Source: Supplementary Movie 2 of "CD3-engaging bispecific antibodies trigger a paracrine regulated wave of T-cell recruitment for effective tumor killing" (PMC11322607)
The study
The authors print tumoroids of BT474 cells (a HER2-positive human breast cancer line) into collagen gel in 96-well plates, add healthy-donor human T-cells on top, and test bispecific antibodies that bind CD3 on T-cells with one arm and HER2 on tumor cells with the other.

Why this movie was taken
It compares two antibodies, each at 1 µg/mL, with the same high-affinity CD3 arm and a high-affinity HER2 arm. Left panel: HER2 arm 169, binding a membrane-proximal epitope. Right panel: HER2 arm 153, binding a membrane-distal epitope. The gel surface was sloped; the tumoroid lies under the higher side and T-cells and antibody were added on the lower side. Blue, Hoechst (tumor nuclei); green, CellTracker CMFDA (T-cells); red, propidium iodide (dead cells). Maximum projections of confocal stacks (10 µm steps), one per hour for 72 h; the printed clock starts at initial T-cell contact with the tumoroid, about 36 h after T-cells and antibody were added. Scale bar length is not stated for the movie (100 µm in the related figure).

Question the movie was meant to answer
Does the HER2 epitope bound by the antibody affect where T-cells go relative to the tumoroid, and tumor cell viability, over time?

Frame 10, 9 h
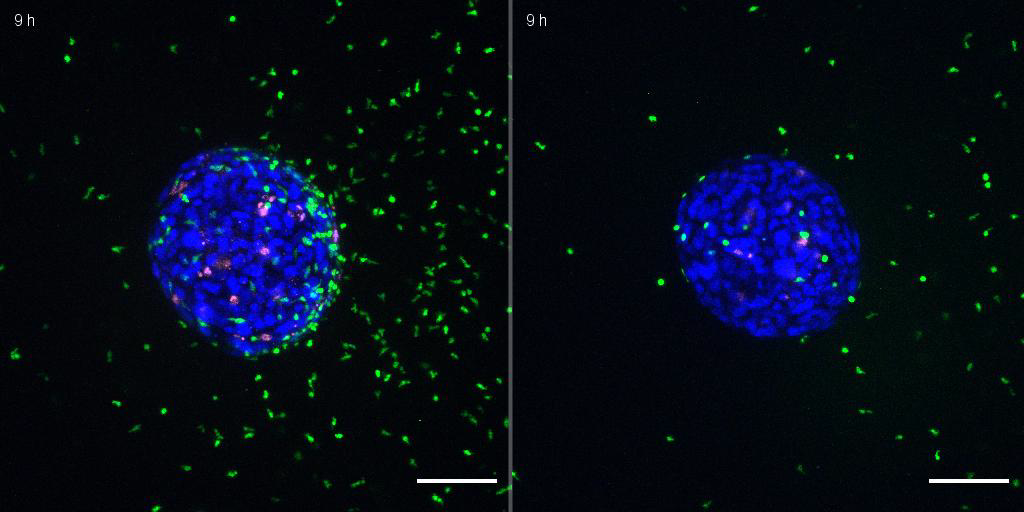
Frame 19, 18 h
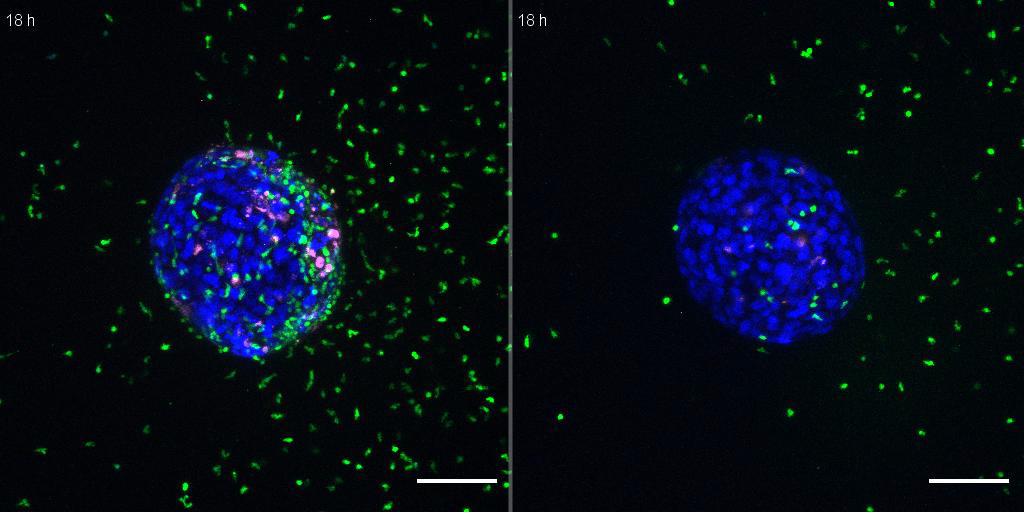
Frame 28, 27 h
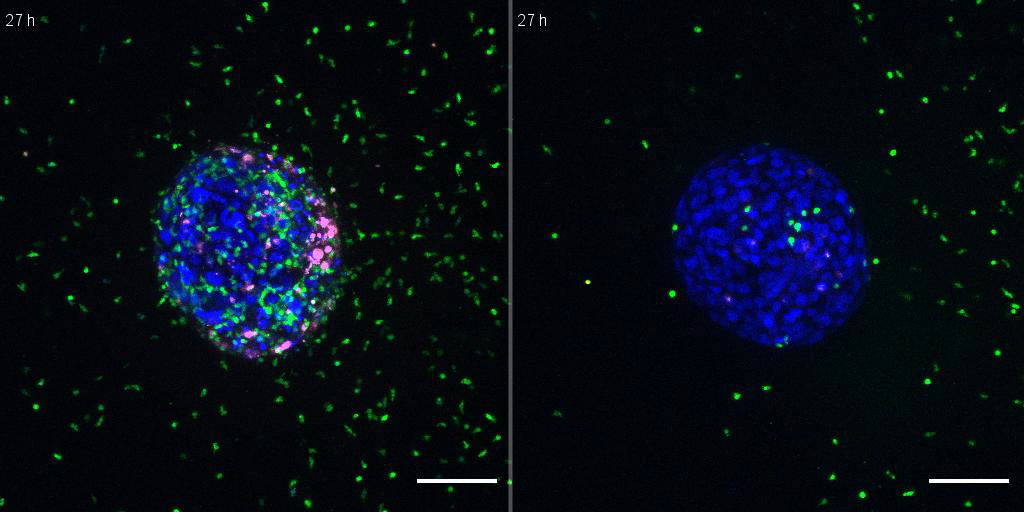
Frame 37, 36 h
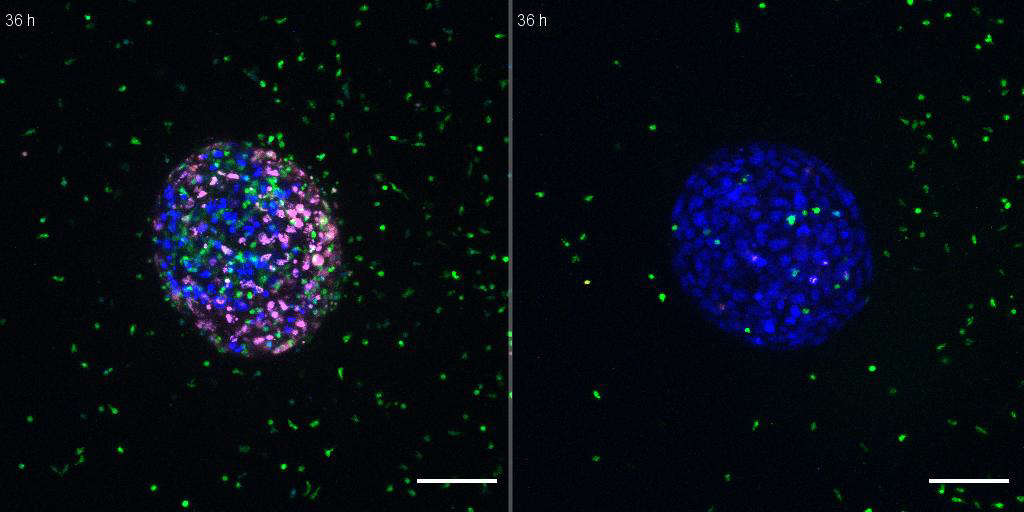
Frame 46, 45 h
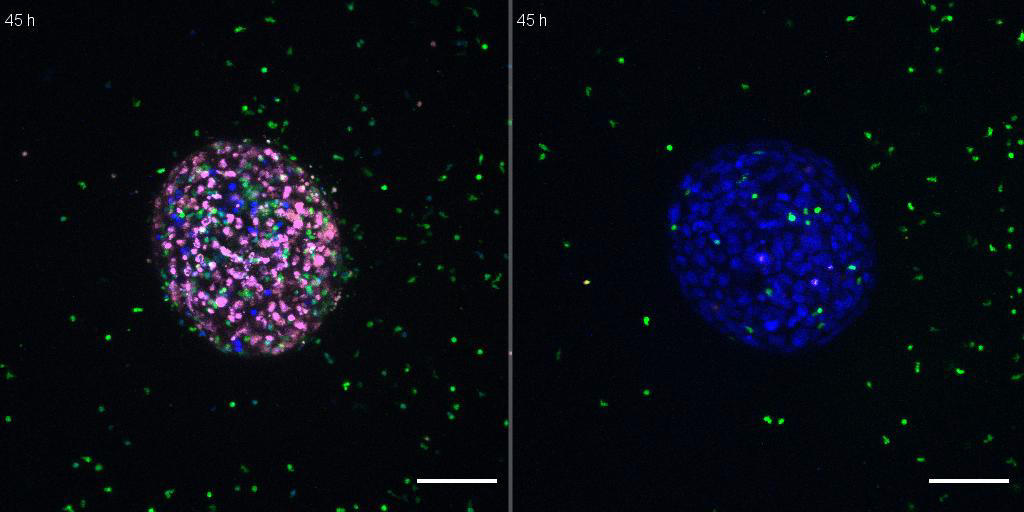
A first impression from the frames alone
T-cells cover the tumoroid many hours before most tumor cells die, and death then rises steeply. Seen: T-cells lie across most of the projected 169 tumoroid by about 27 h, when only about 15% of nuclear area is propidium iodide-positive. That share is about 46% at 36 h and 85% at 45 h, while T-cell signal falls from about 32 h and no fresh influx appears. Known: propidium iodide enters late in death, and repeated sublethal T-cell hits can add up in other systems. Inference: the tumoroid may pass a collective threshold through accumulated damage, T-cell maturation or cytokine build-up, rather than dying at a rate set by the T-cells present at that moment.

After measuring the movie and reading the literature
T-cells cover tumoroid hours before it dies
In one antibody-treated tumour ball, T-cells spread over the surface many hours before most tumour cells die, and death comes first on the side where the T-cells entered; the paper already plots this order of events for a sister antibody.

What cannot be tested comes first. The movie has no caspase signal, no depth, no T-cell dose and no blocking condition, so it cannot say why death is late. It shows one 169 tumoroid.

The observation itself is real. T-cells spread from the supply side until, at 27 h, 62% of 148 tiles hold T-cell signal and 99% have held some. PI-positive share is then 17%, rising to 50% at 36 h and 87% at 45 h. Death follows first T-cell signal by at least 6 h in 139 of 145 tiles, but shuffled tiles give 90%, so that count shows overall delay only. The loss rate of living area rises about fifteenfold while visible T-cell area falls by almost two thirds. The Herceptin tumoroid of Movie 1 repeats the delay; the two non-killing panels do not.

Two corrections. T-cell brightness halves within 30 h, so the early decline is partly label loss; after adjustment T-cells peak near 32 h. And death is staggered: 25% PI is reached at 20 h (17-24) on the entry side but 35-37 h (32-38) in the three far fifths. That speaks against one switch for the whole tumoroid. Movie 1 shows no such front, so I claim it for one tumoroid.

The interpretation is half right. A constant killing rate per visible T-cell is a poor fit. But my first conclusion, that accumulated exposure fits best, fails a fuller comparison: a pure clock does better in 169 (0.017 against 0.031-0.057) and as well in Movie 1; current T-cells with growing potency also do well. Within the tumoroid, arrival does not predict death once position is removed. Accumulated damage, maturation and a shared signal therefore remain unseparated, as published simulations warn. Projection may inflate the lag, since early T-cells sit mainly at the rim.

An ordinary account is enough: non-activated T-cells that need a day or more to kill fully with such antibodies, arriving from one side. The same group later found killing of HER2-positive tumoroids unaffected by blocking IFN-gamma or TNF.

The source paper states and plots the sequence: recruitment, then killing, then T-cell decline, in Fig. 5B for Herceptin, shown in Fig. 6A for 169. Figs 4 and 7 and the supplement add no time course. What remains new is regional timing in one tumoroid, a modest addition. Per-nucleus contact and caspase timing in the z-stacks, with preactivated against resting T-cells, would decide.

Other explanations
1. Tumoroid-wide threshold. Against: entry side 25% PI 12-17 h before the other far regions, intervals not overlapping. For: the far three fifths die together (50% at 38-40 h), a clock alone fits the curve, and local arrival does not predict death. A global signal acting on most of the tumoroid after the entry edge has died is not excluded. About 15%.
2. Cytokine build-up. For: CD3xHER2 bystander killing works through IFN-gamma and TNF; IFNGR1 loss reduces kill in another system. Against: killing of HER2+ tumoroids was unaffected by neutralising IFN-gamma or TNF in the same group's later work. About 10% as main cause (this would be one form of rival 1).
3. Late dye entry only. Against: contact-to-apoptosis lag 1.8 ± 1.5 h in another CTL system; 50% loss 12 h after antibody with T-cells printed nearby; here 14-23 h interquartile. Not tested here. About 5%.
4. Projection: T-cells cover the outside, inner nuclei die later. For: T-cells mainly at the rim early in the one-plane movie; 25% PI at 24 h in the outer ring, 36 h in the centre. This would inflate the lag and may explain the missing local coupling. Not excluded; likely contributes.
5. Label loss explains the T-cell fall before, but not after, 32 h.
6. Neighbour-to-neighbour spread. AUC 0.90 at first. With 3 h lag and position removed the gain vanishes in 169 (best 3.309 against 3.316) but remains in Movie 1 (4.432 against 4.630, as large as exposure, 4.450). Unsupported in 169, undecided in Movie 1.

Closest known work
Nearest: PMC11322607 (source, opened): same movie and order of events, plotted for a sister antibody.
PMC11967296 (opened, passages): same group; T-cells accumulate from 4-8 h, before killing, 50% loss at 12 h; HER2+ killing unaffected by IFN-gamma/TNF neutralisation. Differs: T-cell clusters printed close.
PMC8410835 (opened, passages): additive sublethal hits at high CTL density. Differs: single-cell damage reporters.
PMC7386628 (opened, passages): multi-hit simulations give delayed, accelerating killing; population curves cannot identify it.
PMC9458754 (opened, passages): CD3x5T4 kill tracks activation over 24-72 h; Fas and IFNGR1 contribute. Differs: mixed culture.
PMC8771540 (opened, passages): caspase time-lapse of spheroids with CD3 engagers. Differs: preactivated T-cells.
PMC10384826 (opened, passages): modelling of killing in gels.
PMC7669268 (abstract only): CTL swarming by chemokines.
Left as new: region-by-region timing of death in one tumoroid; no new mechanism.

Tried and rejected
- Artefacts: three PI cuts, three T-cell cuts, brightness adjustment; order of events survives.
- 'Accumulated exposure fits best': withdrawn; a pure clock fits as well or better.
- Tile count of delayed death as evidence of local cause: withdrawn; shuffled tiles give 90% (169) and 97% (Movie 1).
- Local arrival-to-death coupling: raw rho 0.41 to 0.62, -0.02 after position. In Movie 1, exposure to 27 h has a weak partial link to death time (rho -0.24, p 0.02), arrival none (0.15, p 0.16).
- One-sided front in Movie 1: not found (arrival-death rho -0.05).
- Neighbour spread: vanishes in 169, remains in Movie 1. A check was the same script and failed.
- Shrinking lag toward the far side: dropped, arrival noise and label loss would produce it.

